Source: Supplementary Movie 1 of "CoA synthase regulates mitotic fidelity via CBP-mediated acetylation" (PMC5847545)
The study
The authors use siRNA to lower COASY (Coenzyme A synthase, the enzyme for the last two steps of Coenzyme A synthesis) in cultured human cells, and ask whether this enzyme plays any part in protein acetylation or in cell division.

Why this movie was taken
It is the control for a pair of live-cell movies; the other shows cells given COASY siRNA. A549 cells (human lung adenocarcinoma) stably expressing histone H2B-mCherry (red, marks the nucleus and chromatin) were transfected with control siRNA for 24 h before imaging. Red fluorescence is overlaid on a grey DIC (transmitted light) image in a single panel, taken on an incubator microscope. The methods give one image every 6 min; the file has 14 frames. A clock in the first frame reads 00:00 (units not printed) and the scale bar is 10 µm. The last frame appears as grey DIC only, without red signal, clock or scale bar; the paper does not explain this.

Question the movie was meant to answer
How does a control-transfected cell behave over time, in particular if it divides, how long does this take and how does it end?

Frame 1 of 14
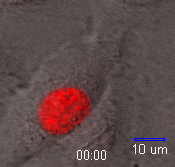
An A549 lung carcinoma cell is in interphase, or at most at the very start of prophase: its H2B-mCherry fills one smooth-edged oval nucleus, about 18 by 15 µm, and no separate chromosomes can be made out. H2B is a core histone, so the tag follows the DNA itself. The signal is finely mottled, as expected where chromatin density varies, and there are no clear large nucleolar gaps. That texture would fit a G2 nucleus beginning to condense, but one frame cannot separate this from ordinary interphase chromatin. The sharp nuclear border suggests the envelope is still intact, and the low-contrast, granular cytoplasm in DIC shows a cell still flat and spread on its substrate.

If this cell enters mitosis, known biology predicts that it will condense its chromosomes, round up, break down its envelope and align the chromosomes on a spindle. The checkpoint holds back anaphase until kinetochores are attached, and an actomyosin ring then divides the cytoplasm. Control siRNA should leave COASY, and so the last steps of CoA synthesis, intact. CoA is the precursor of acetyl-CoA, the donor for protein acetylation, so this cell provides the baseline timing and outcome against which COASY loss can be judged.

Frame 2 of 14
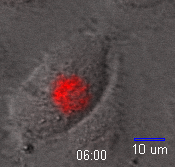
The cell has entered mitosis and has probably just broken down its nuclear envelope, putting it at the prophase-to-prometaphase transition. Within 6 min (the clock therefore reads minutes and seconds), the smooth oval of H2B-mCherry has become a ragged, clumpy mass about 13 µm across, with chromatin knobs projecting where the sharp border was. Cdk1–cyclin B activity is known to drive condensin loading and lamina disassembly at this stage. Once the lamina is gone, nothing holds the chromosomes to a smooth outline, and spindle microtubules can reach their kinetochores. The envelope itself is unlabelled, so very late prophase remains possible.

The chromatin has also shifted about 6 µm toward the middle of the cell, probably pulled by microtubules and carried by the changing cell shape. The cell margin now stands out in DIC as a thick curved edge, consistent with early rounding as adhesions weaken and cortical tension rises. The first frame's mottled nucleus was therefore most likely late G2 or prophase.

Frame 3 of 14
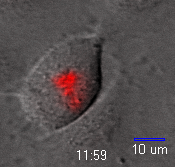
The cell is now in prometaphase, and its spindle is gathering the chromosomes. The ragged H2B-mCherry mass has drawn into an uneven band about 14 µm long, with a broad clump at one end and a narrower tail, so the chromatin no longer fills a nucleus-shaped space. This strengthens the earlier reading that the envelope had broken down. Kinetochores are probably being captured by microtubules and moved toward the spindle equator by dynein, CENP-E and chromokinesins, but the band is too lopsided to call a metaphase plate. The fainter H2B haze on one side is probably chromosomes out of focus, not yet aligned.

The cell body is rounding at the same time: one margin has pulled in by roughly 5 µm and become steep and high-contrast in DIC, and thin strands resembling retraction fibres remain at its corners. In other cells, RhoA-driven cortical tension, osmotic pressure and focal-adhesion loss produce this rounding, which makes room for the spindle.

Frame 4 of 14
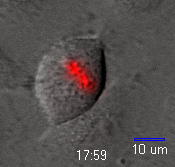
The spindle has brought most chromosomes to its equator, putting the cell in late prometaphase or early metaphase 12-18 min after the apparent envelope breakdown, which fell somewhere between the first two frames. The lopsided clump and tail have become a more even H2B-mCherry bar, about 13 µm long and 4-5 µm thick, and the haze on one side has shrunk, as expected if those chromosomes have joined the plate. The edges remain fuzzy, so some kinetochores may still lack stable attachment to both poles, and the checkpoint is probably still restraining APC/C.

The plate has also moved about 5 µm and turned by roughly 20°, about 2 µm of the movement being shared by the rounding cell's own centre. It now lies about 2.5 µm off-centre, with one end close to the steep cell margin. If the spindle is perpendicular to it, about 60% of the cell's profile lies beyond one side of the plate and 40% beyond the other. In other cells, cortical dynein pulling on astral microtubules corrects such offsets. Rounding continues: the opposite margin has retracted by 4-5 µm, and its long thin process is no longer visible.

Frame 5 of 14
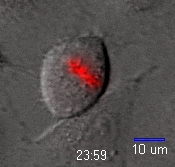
The spindle is still holding the chromosomes at its equator, and the cell has not entered anaphase 18-24 min after the apparent envelope breakdown. The H2B-mCherry bar remains a single mass about 14 µm long, somewhat more continuous and no thicker, so congression is probably nearly complete. Small chromatin knobs still project from its flanks, and these could be chromosome arms or late-aligning chromosomes. H2B cannot show kinetochore attachment, so the plate alone does not reveal whether the checkpoint has been satisfied.

The bar has turned by about 10° and shifted only 1–2 µm, together with the cell body. It still lies about 2.5 µm off-centre, with about 40% of the cell's profile on its near side, so the spindle has kept its place within the cell without recentring.

Rounding continues: the cell has shortened by about 2 µm and its corners are smoother. At one corner it has left a strand about 10 µm long, probably a retraction fibre or tail. In other cells, such fibres keep substrate contact and help orient the spindle.

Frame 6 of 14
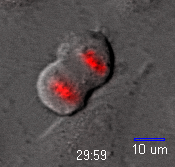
The cell has passed through anaphase and begun cytokinesis, all within 6 min. The single plate has become two parallel H2B-mCherry bars about 13-14 µm apart, separating at an average of at least 2 µm/min. With breakdown and anaphase each bracketed by a 6 min gap, anaphase began 18–30 min after the apparent envelope breakdown. The checkpoint must have been satisfied before the sisters parted, possibly already at the last frame: in human cells cyclin B1 ubiquitination starts once chromosomes are bi-oriented in metaphase [PMC4400591]. APC/C–Cdc20 is known to trigger securin and cyclin B destruction, freeing separase to cut cohesin. Kinetochore fibres then shorten and the spindle elongates. No lagging chromosome or bridge is visible between the sets, but the fuzzier set is probably slightly out of focus.

Opposing furrows have narrowed the waist to roughly 14 µm, midway between the sets, as expected if centralspindlin and Ect2 activate RhoA there. The set facing the larger cytoplasm travelled nearly twice as far from the old plate, so the division plane shifted about 2 µm toward the cell centre, offsetting the earlier off-centre plate. Bulges beside the furrow and at the far pole are probably blebs, which in other cells release cortical pressure.

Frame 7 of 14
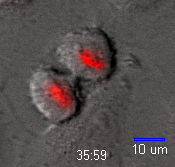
The cell has almost finished furrowing and is now in telophase, within 12 min of anaphase onset. The waist has narrowed from about 14 µm to roughly 2-3 µm, an average of nearly 2 µm/min, leaving two rounded daughters of similar size. Myosin II is known to slide actin filaments in the ring, which also compacts the spindle midzone into a midbody. Neither is labelled here, and a thin cytoplasmic bridge probably still joins the daughters, so abscission cannot be claimed.

The H2B-mCherry sets have separated by only about 2 µm more, so the fast part of anaphase ended around the last frame. Both remain dense bars of about the same length and thickness, with no chromatin visible in the cleft. Nuclear envelopes may be reforming, but decondensation is not evident. The sets have tilted out of parallel, probably as the daughters pivot around their narrow connection. Their roughened margins suggest continuing cortical blebbing or early ruffling.

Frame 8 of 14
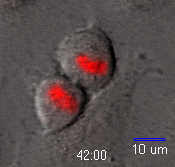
The daughters are in later telophase and have begun rebuilding their nuclei, 12–18 min after anaphase onset. Both H2B-mCherry sets have thickened from about 4 to 5 µm, and both have also lengthened by 1–2 µm. The upper set remains crisp as it broadens, so defocus alone is an unlikely explanation. Falling Cdk1 activity and phosphatases are known to let chromatin loosen while membranes and pores assemble around it. Nuclear import probably then drives swelling, but neither set is yet a rounded nucleus.

The sets are about 1 µm closer, so spindle-driven separation has ended. The daughters now press together along a broader front, the upper one bulging into the cleft, which hides any midbody and leaves abscission undecided.

Their ragged margins have smoothed, suggesting that cortical blebbing has subsided. Pointed corners and thin edges at the periphery suggest early respreading, probably as integrin adhesions strengthen along retained retraction fibres.

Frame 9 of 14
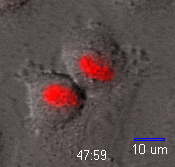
The daughters are now respreading quickly, 18–24 min after anaphase onset, which strengthens the earlier hint. The upper daughter has lost its steep outer margin and sends a thin, ruffled apron about 10 µm beyond it, while the lower one extends a spiky edge roughly 5 µm outward. Both advance mainly away from their sister. In other cells, falling Cdk1 activity relaxes cortical tension while Rac-driven actin growth and new integrin adhesions pull the edge out, often along retained retraction fibres.

Nuclear rebuilding continues in step: the profile of each H2B-mCherry mass has grown by a similar fraction, roughly a fifth to a third. They differ in shape rather than amount. The lower mass has widened from about 5 to 6.5 µm, taken on a smooth, blunt outline and turned by about 30°. The upper has lengthened by about 1 µm and widened a little less, so it keeps a bar-like form. Decondensation and nuclear import probably contribute, though flattening or tilt could also broaden the profile.

The nuclei stay about 15 µm apart, so spreading has not yet pulled them apart. The lower daughter keeps a steep edge at the contact, where abscission remains undecided.

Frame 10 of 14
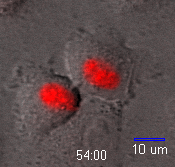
The daughters are rebuilding interphase-like nuclei, 24–30 min after anaphase onset. The upper daughter's H2B-mCherry mass has widened by about 1.5 µm, to 7–8 µm, and changed from a bar to a smooth oval, its profile growing by a third or more. The lower has grown more modestly, by about 0.7 µm in width. The enlarging, rounding profiles suggest that decondensation is well under way; the mottling does not, being no stronger than in the metaphase plate, and brightness cannot report compaction because the display is rescaled from frame to frame. Growth on this scale probably reflects sealed envelopes importing nuclear proteins, but neither envelope nor import is labelled, and flattening of the spreading cells would add to it, perhaps most in the upper daughter, which flattened first.

The lower daughter has pushed its outer margin about 5 µm further and lost much of its relief. The upper daughter's ruffled apron has not advanced and seems to have settled behind a straighter, ridged edge, perhaps by ruffles folding back.

The nuclei are now about 1.5 µm further apart, the first hint that spreading draws them away from each other. The steep cortex persists mainly at the sister contact, where a fine bridge could still be hidden and abscission remains undecided.

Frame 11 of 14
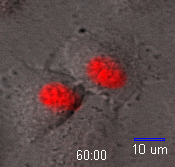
The daughters are flattening back into interphase shape, 30–36 min after anaphase onset, and the upper one has resumed spreading. The ridged edge where its apron had settled is gone, replaced by low-relief cytoplasm with fine strands reaching roughly 10 µm farther out, so the previous pause was brief. These could be new filopodia or old retraction fibres being followed outward; Rac- and Arp2/3-driven actin growth with new adhesions probably supplies the advance. The lower daughter's outer margin has also become hard to trace, as expected of a thinning lamella.

Both nuclei are still enlarging, now at a similar and slower pace: each H2B-mCherry profile has grown by roughly a tenth and widened by under 1 µm. This fits continued decondensation and import, with flattening contributing. Their chromatin texture has not visibly changed.

The nuclei have separated by another 1–1.5 µm, mostly through movement of the upper one, which supports the idea that spreading draws them apart. At the sister contact, the lower daughter's steep cortex has softened, suggesting that it is flattening there too. No bridge or midbody can be identified, so abscission stays undecided.

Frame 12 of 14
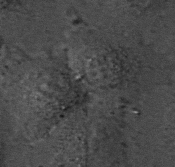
The two daughters seem to be completing their return to a flat interphase shape. The lower daughter's dark, steep cortex at the sister contact has faded into broken, low-relief granular cytoplasm, continuing the softening seen before. The upper daughter also lies thin, with fine granules across its body and no sharp outer margin. Strengthening adhesions and falling cortical tension probably drive this flattening. The absence of H2B-mCherry is not chromatin loss, since the whole fluorescence overlay is missing, and without the clock the interval since the last frame is uncertain.

The upper daughter has a rounded, textured area where its nucleus lay, containing faint round bodies a few micrometres across. These could be re-forming nucleoli, as expected when rRNA transcription resumes after mitosis, but vesicles would look similar in DIC.

A compact refractile body, about 2–3 µm wide, sits at the sister contact. It could be a midbody or its remnant, though a membrane fold is equally possible, so abscission remains undecided.

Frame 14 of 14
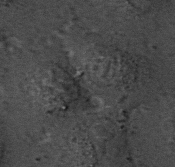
The daughters stay flat and keep remodelling their edges, as expected of early G1 cells. Beside the sister contact a smooth, granule-poor wedge has extended a few micrometres, probably a thin actin-rich lamella that excludes organelles. It seems to come from the lower daughter, but the upper daughter and an unlabelled neighbour meet here too. A curved ridge about 4 µm across has appeared at its tip, perhaps a ruffle or macropinocytic cup. The upper daughter's granules have hardly moved, so its inner cytoplasm shows no clear further spreading.

The refractile body persists at the sister contact, now beside a clearer cell border and within about 2 µm of where the cleavage neck closed. That position would fit a midbody or its remnant. Persistence alone is weak evidence, because a similar compact body also persists at the lower daughter's far border, where no midbody is expected. Abscission remains unproven; normal adherent human fibroblasts take 2–3 hours to complete it [PMC5823655]. A round body also persists in the upper nuclear area, modestly supporting a nucleolus.

Without H2B-mCherry, nuclear growth cannot be followed. Overall, this control cell reached anaphase 18–30 min after apparent envelope breakdown and formed two daughters, without visible chromosome bridges, laggards or furrow regression.

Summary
An A549 cell divided once, using its spindle to sort chromosomes and its cortex to change shape. At 0 min its H2B-mCherry filled a smooth nucleus, probably late G2 or prophase. By 6 min the ragged chromatin indicated that the envelope had probably broken down, and the cell was starting to round up. The spindle gathered the chromosomes through 12 min and held them in a plate at 18–24 min. Between 24 and 30 min the sister sets separated, which implies that the checkpoint had been satisfied and cohesin cut. The furrow was already ingressing at 30 min, midway between the sets, and had almost closed by 36 min. From 42 min both chromatin masses lengthened and broadened, and by 54 min both were smooth ovals, consistent with decondensation and nuclear import. The daughters meanwhile respread, and were flat in the final grey frames, whose times are not shown. Spindle, envelope, actomyosin and adhesions were unlabelled, so their roles are inferred from other work. H2B brightness cannot report compaction, because the display was rescaled from frame to frame.

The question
The movie answers clearly for timing and outcome in this one cell, and partly overall. Apparent envelope breakdown fell between frames 1 and 2 (0–6 min) and anaphase onset between frames 5 and 6 (24–30 min), so that interval was 18–30 min. Furrowing was nearly complete by frame 7 (36 min), and frames 9–11 show two respreading daughters, each with one nucleus. No bridge, lagging chromosome or furrow regression was visible. Abscission is unproven, and 6 min sampling could miss brief errors. The companion COASY siRNA cell lost its smooth nucleus equally early but separated its chromosomes only at 66–72 min and ended with one bilobed chromatin mass. One cell per condition cannot give the normal range or establish the effect of COASY loss, and neither movie reports acetylation.

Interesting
1. The metaphase plate stayed about 2.5 µm off-centre, with about 40% of the cell's profile on its near side, yet the daughters were similar in size (about 54:46). In anaphase (frame 6) the set facing more cytoplasm travelled nearly twice as far. Cortical dynein or polar blebbing may correct spindle position late. Confidence is moderate, from one cell in projection. Test: image tubulin and membrane in many cells, and deplete dynein or LGN.

2. The sister nuclei grew in step until 48 min; then the upper one gained a third or more in profile by 54 min while the lower gained little, and both grew equally again by 60 min. The upper daughter had flattened first, so cell spreading may flatten the nucleus and enlarge its profile, separately from import. Confidence is low, since tilt could mimic this. Test: measure nuclear volume in 3D with lamin, an import reporter and H2B every minute, with spreading blocked or allowed.

3. A refractile body sat at the sister contact in the final grey frames, close to where the neck had closed. It could be a midbody or its remnant, implying that a bridge outlasts respreading. Confidence is low, since a membrane fold would look similar and a like body persisted at the lower daughter's other border. Test: label tubulin, MKLP1 and CHMP4B, then check cytoplasmic exchange between daughters by photobleaching.

